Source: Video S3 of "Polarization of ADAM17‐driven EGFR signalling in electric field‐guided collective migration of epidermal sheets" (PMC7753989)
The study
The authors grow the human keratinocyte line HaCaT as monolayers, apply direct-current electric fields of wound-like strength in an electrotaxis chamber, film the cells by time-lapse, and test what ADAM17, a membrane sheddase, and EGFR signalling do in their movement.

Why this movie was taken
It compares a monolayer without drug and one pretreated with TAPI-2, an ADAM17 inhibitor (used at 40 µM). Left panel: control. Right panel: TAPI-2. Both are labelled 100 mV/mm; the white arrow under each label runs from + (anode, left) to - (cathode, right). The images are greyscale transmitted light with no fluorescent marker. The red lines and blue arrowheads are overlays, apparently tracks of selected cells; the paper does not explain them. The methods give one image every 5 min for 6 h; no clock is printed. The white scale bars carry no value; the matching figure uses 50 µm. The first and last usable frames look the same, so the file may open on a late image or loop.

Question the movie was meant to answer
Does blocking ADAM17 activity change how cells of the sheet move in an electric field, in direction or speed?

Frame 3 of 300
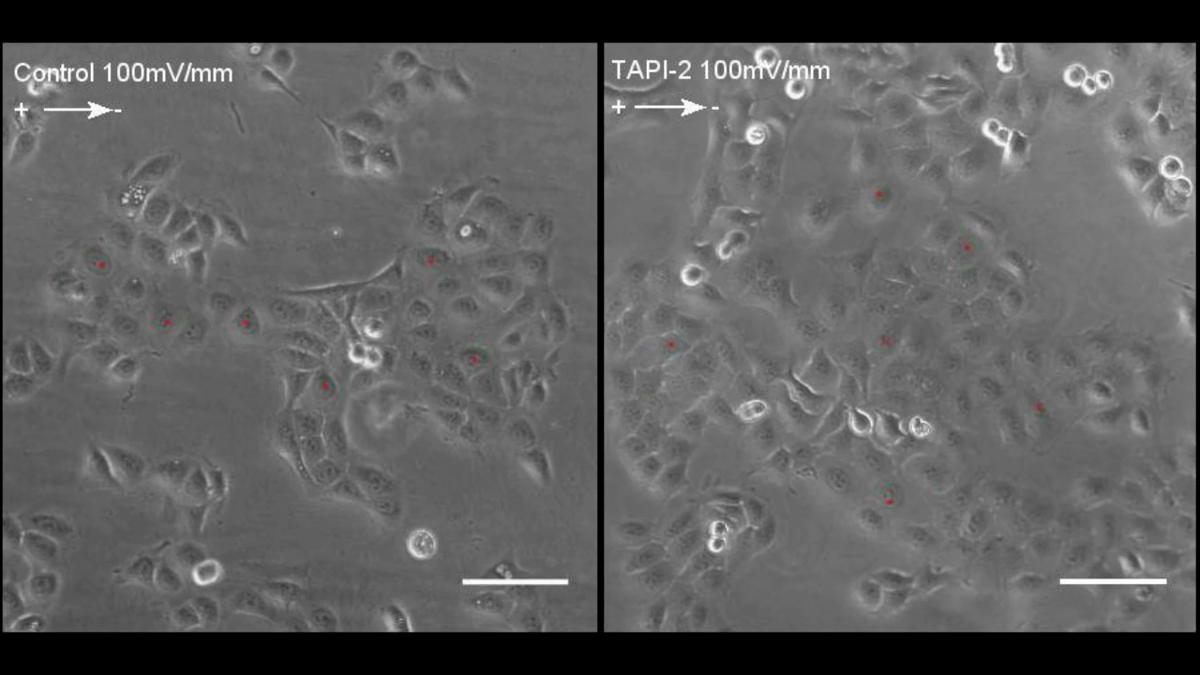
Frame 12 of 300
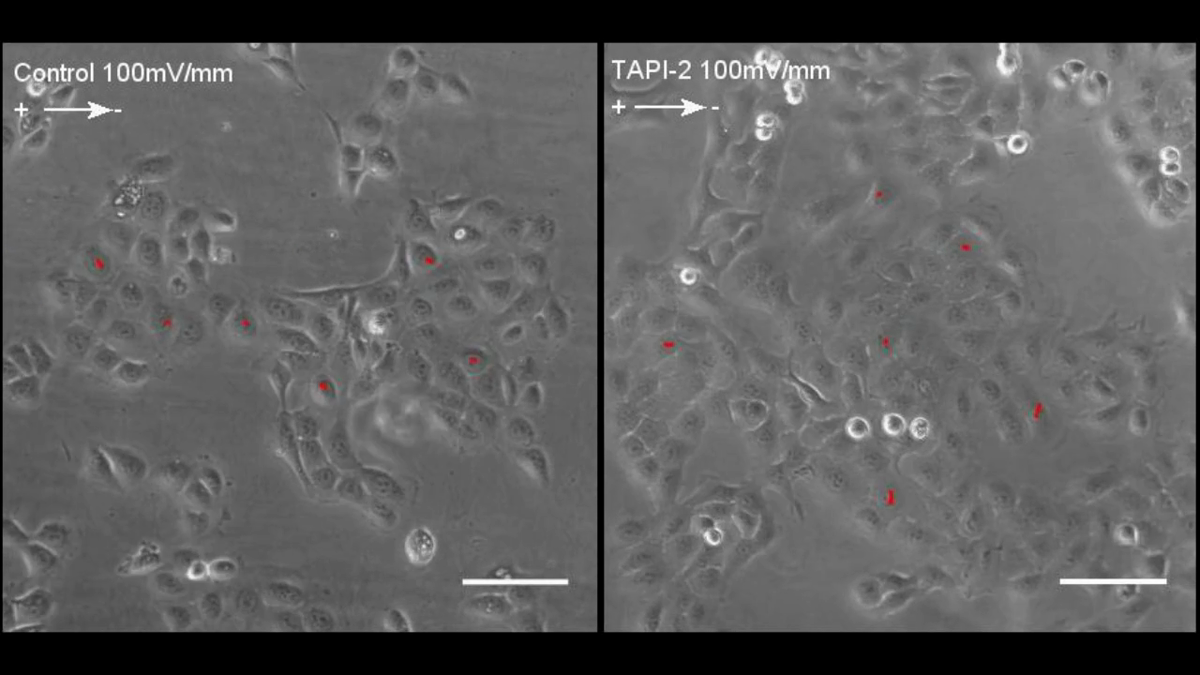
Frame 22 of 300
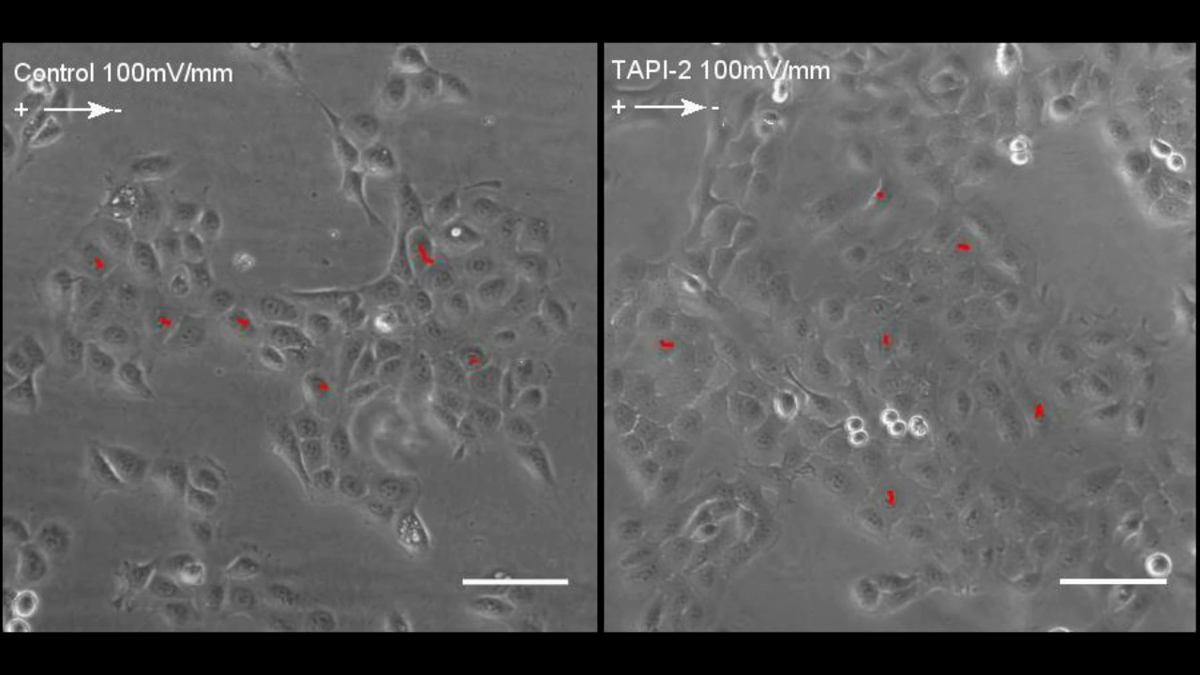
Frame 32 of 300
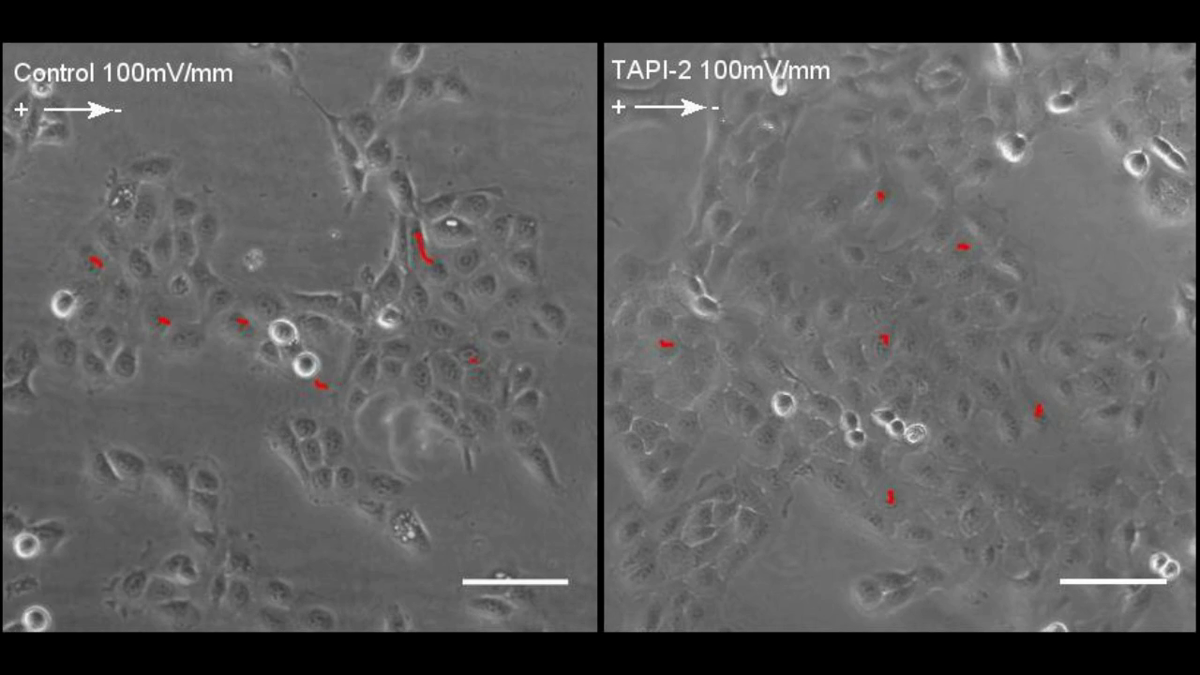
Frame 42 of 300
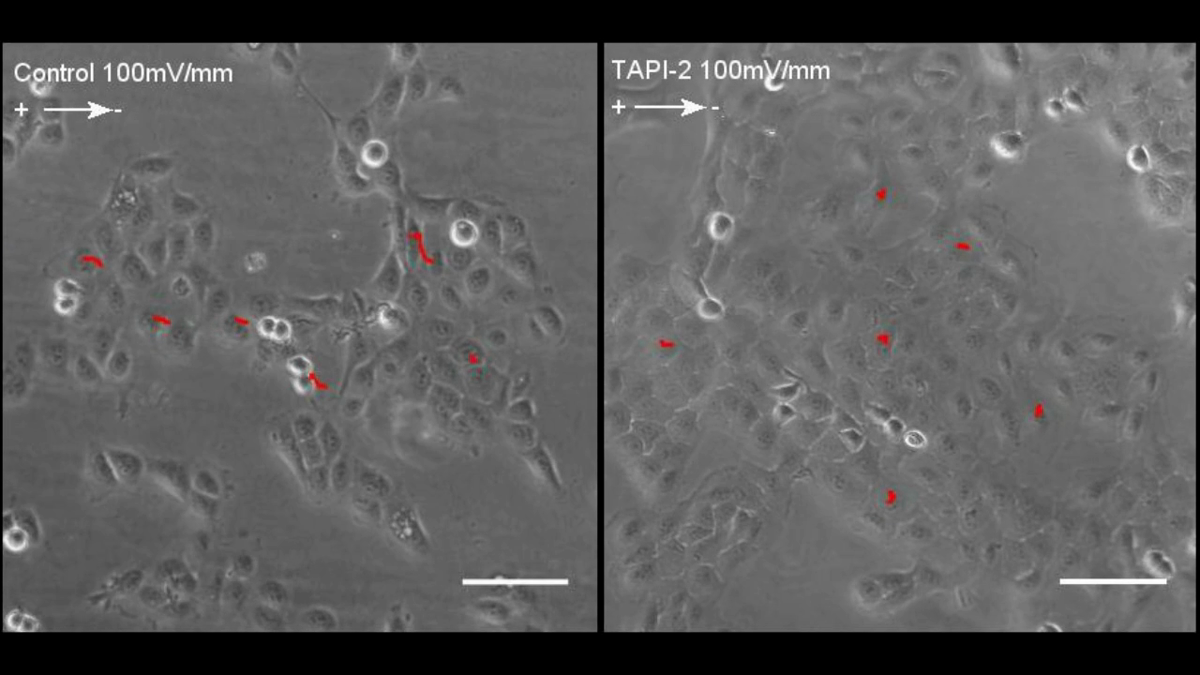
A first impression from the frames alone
TAPI-2 cells may stay rounded longer before they cleave. In the sampled frames most control cells go from rounding to furrow in about 8-17 file frames, roughly 20-45 min if each 5 min image is shown about twice. Examples are the lower-margin tracked cell (26 to 38-39), the cell behind the anode-most tracked cell (81 to 94), the lower-strand cell (102 to 119) and the cell beside the third track (136 to 146). Several TAPI-2 cells take longer: the anode-side strand cell is round at 39 and cleaves only at about 68, a lower central cell is round by about 64-68 and cleaves only at about 102, and the cell round at 123 has no clear furrow at 149. Others overlap the control range (26 to 39, 77 to 94), so this is a shift in the tail and perhaps the middle. The notes treat division under the drug as normal, but completing division is not the same as normal timing. A slower mitosis could come from weaker EGFR or other metalloproteinase-dependent signalling, altered adhesion during rounding, crowding, or drug or light stress. The cause is a guess.

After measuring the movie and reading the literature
Drug-treated skin cells stay round longer before dividing
In one filmed field of human skin cells treated with the ADAM17 blocker TAPI-2, 6 of 11 dividing cells stayed rounded for about 50 minutes or more before pinching in two, against 1 of 89 in five untreated or control fields; the cause is untested.

The tests that would settle the cause could not be run: there is one TAPI-2 field, no vehicle field, no blind scoring, no chromosome marker, and no measurable baseline for ADAM17-silenced cells. What follows is a seen difference with an untested cause.

A dividing keratinocyte lifts into a bright ball, waits while its chromosomes line up, then pinches in two and flattens. The first reader suspected that under TAPI-2 the wait runs long in some cells. At full image rate this holds. The movie contains about 74 real images, each shown about twice, both panels changing at every step. From rounding to furrow, 18 control cells took a median of 6 images, about 30 min; 11 TAPI-2 cells took 10, about 50 min. A contrast-based onset gave the same medians. Six of 11 TAPI-2 cells took ten images or more, against 1 of 89 in five untreated or control-siRNA fields. Flattening after the furrow took the same time in both sheets (5 against 5.5), which argues against a slower clock.

Other movies give partial support. Under the EGFR inhibitor AG1478, 3 of 5 cells took ten images or more. With ADAM17 silenced and HB-EGF supplied, 0 of 9 did. With ADAM17 silenced alone, five already-round cells cleaved at images 2, 6, 9, about 15 and about 20, while others died: mixed.

Several measurements go against a simple reading. Five of 11 TAPI-2 cells fall within the control range, and the early ones (median 8) are shorter than the later ones (median 11), as a declining field would give. Fields without drug also differ (electric field on versus off, p=0.0016), so cell-level p values overstate certainty. Under AG1478 the post-furrow stage tended to be long too (p=0.06). Phosphorylated EGFR under TAPI-2 is near the no-field level, yet no-field cells divide at normal speed. Dying cells in the AG1478 and siADAM17 fields keep stress in play.

The source paper reports migration, ADAM17 activity, EGFR phosphorylation and HB-EGF release; I found no division timing in its searched text, Figs 2-4 or supplement captions. The nearest opened paper links EGFR signalling to early centrosome separation; another shows that loss of FAK signalling slows early mitosis. What is left as new is a longer rounded stage in these two inhibitor fields. Blind scoring with vehicle, replicate fields, ADAM17 siRNA and added HB-EGF would decide it.

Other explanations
1. Different image interval or playback in the TAPI-2 panel: would stretch the post-furrow stage too; it did not (5 vs 5.5, p=0.96). About 0.05.
2. Cooler chamber or declining field health: no imaging-temperature record was found; the late TAPI-2 cells being longer fits decline; unchanged post-furrow time speaks against general slowing. About 0.15.
3. Crowding or scoring bias: TAPI-2 cells are dimmer and round through a teardrop shape, and scoring was not blind. Half-rise scoring agrees and the dense no-field sheet is short (0 of 25 at >=10). About 0.1.
4. Vehicle: no DMSO or vehicle matched in the text. About 0.1, not testable.
5. Off-target or toxic action of 40 µM TAPI-2: fully open. About 0.3.
6. Ordinary field-to-field variation: fields without drug do differ (S1 EF vs no field, means 6.7 vs 5.6, p=0.0016 with cells as units), so such p values overstate certainty; but the TAPI-2 median lies outside all five control medians (6-7). With one field the rank chance is 1 in 6.

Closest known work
Nearest opened: PMC8064503, EGF/EGFR acts through GRK2-MST2-Nek2A to separate centrosomes early, and mistimed separation disturbs chromosome congression. Same: EGFR signalling affects early mitosis. Differs: HeLa/MEF and Mdm2/GRK2; the passages read give no ADAM17 and no keratinocyte timing.
PMC9030014 (opened): loss of integrin adhesion or FAK activity slows centrosome separation and early mitosis in fibroblasts. Differs: not metalloproteinase or EGFR.
Abstracts only: PMC6315415 (EGFR endocytosis in mitosis); PMC5881543 (ADAM17 sheds amphiregulin).
A report that EGF-induced centrosome separation speeds mitosis is recalled, not opened (not returned by search 31).
PMC7753989 (source, passages and figures read): migration.
Left as new: only a longer rounding-to-furrow time in one TAPI-2 and one AG1478 HaCaT field.

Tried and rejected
Uneven clock between panels: rejected. Density as sole cause: not supported by the dense no-field sheet. Tail-only effect: not held, since the median moves, though 5 of 11 cells overlap the control range. A claim that HB-EGF restores timing: dropped, no measurable siADAM17 baseline. A claim that the delay is confined to the pre-furrow stage under EGFR block in general: dropped, AG1478 post-furrow times tended to be long (p=0.06). Persistent round bodies, blebbing cells and edge cells with unclear onset were left out in all panels; control panels also hold round bodies that never cleave. Cells already round at the start and seen to cleave in control fields did so by image 6 (three cells, at 1, 2 and 6); too few to set against siADAM17. First scoring run gave no output, rerun as a check. One siADAM17 and one AG1478 cell seem to cleave and re-fuse: too few to claim.

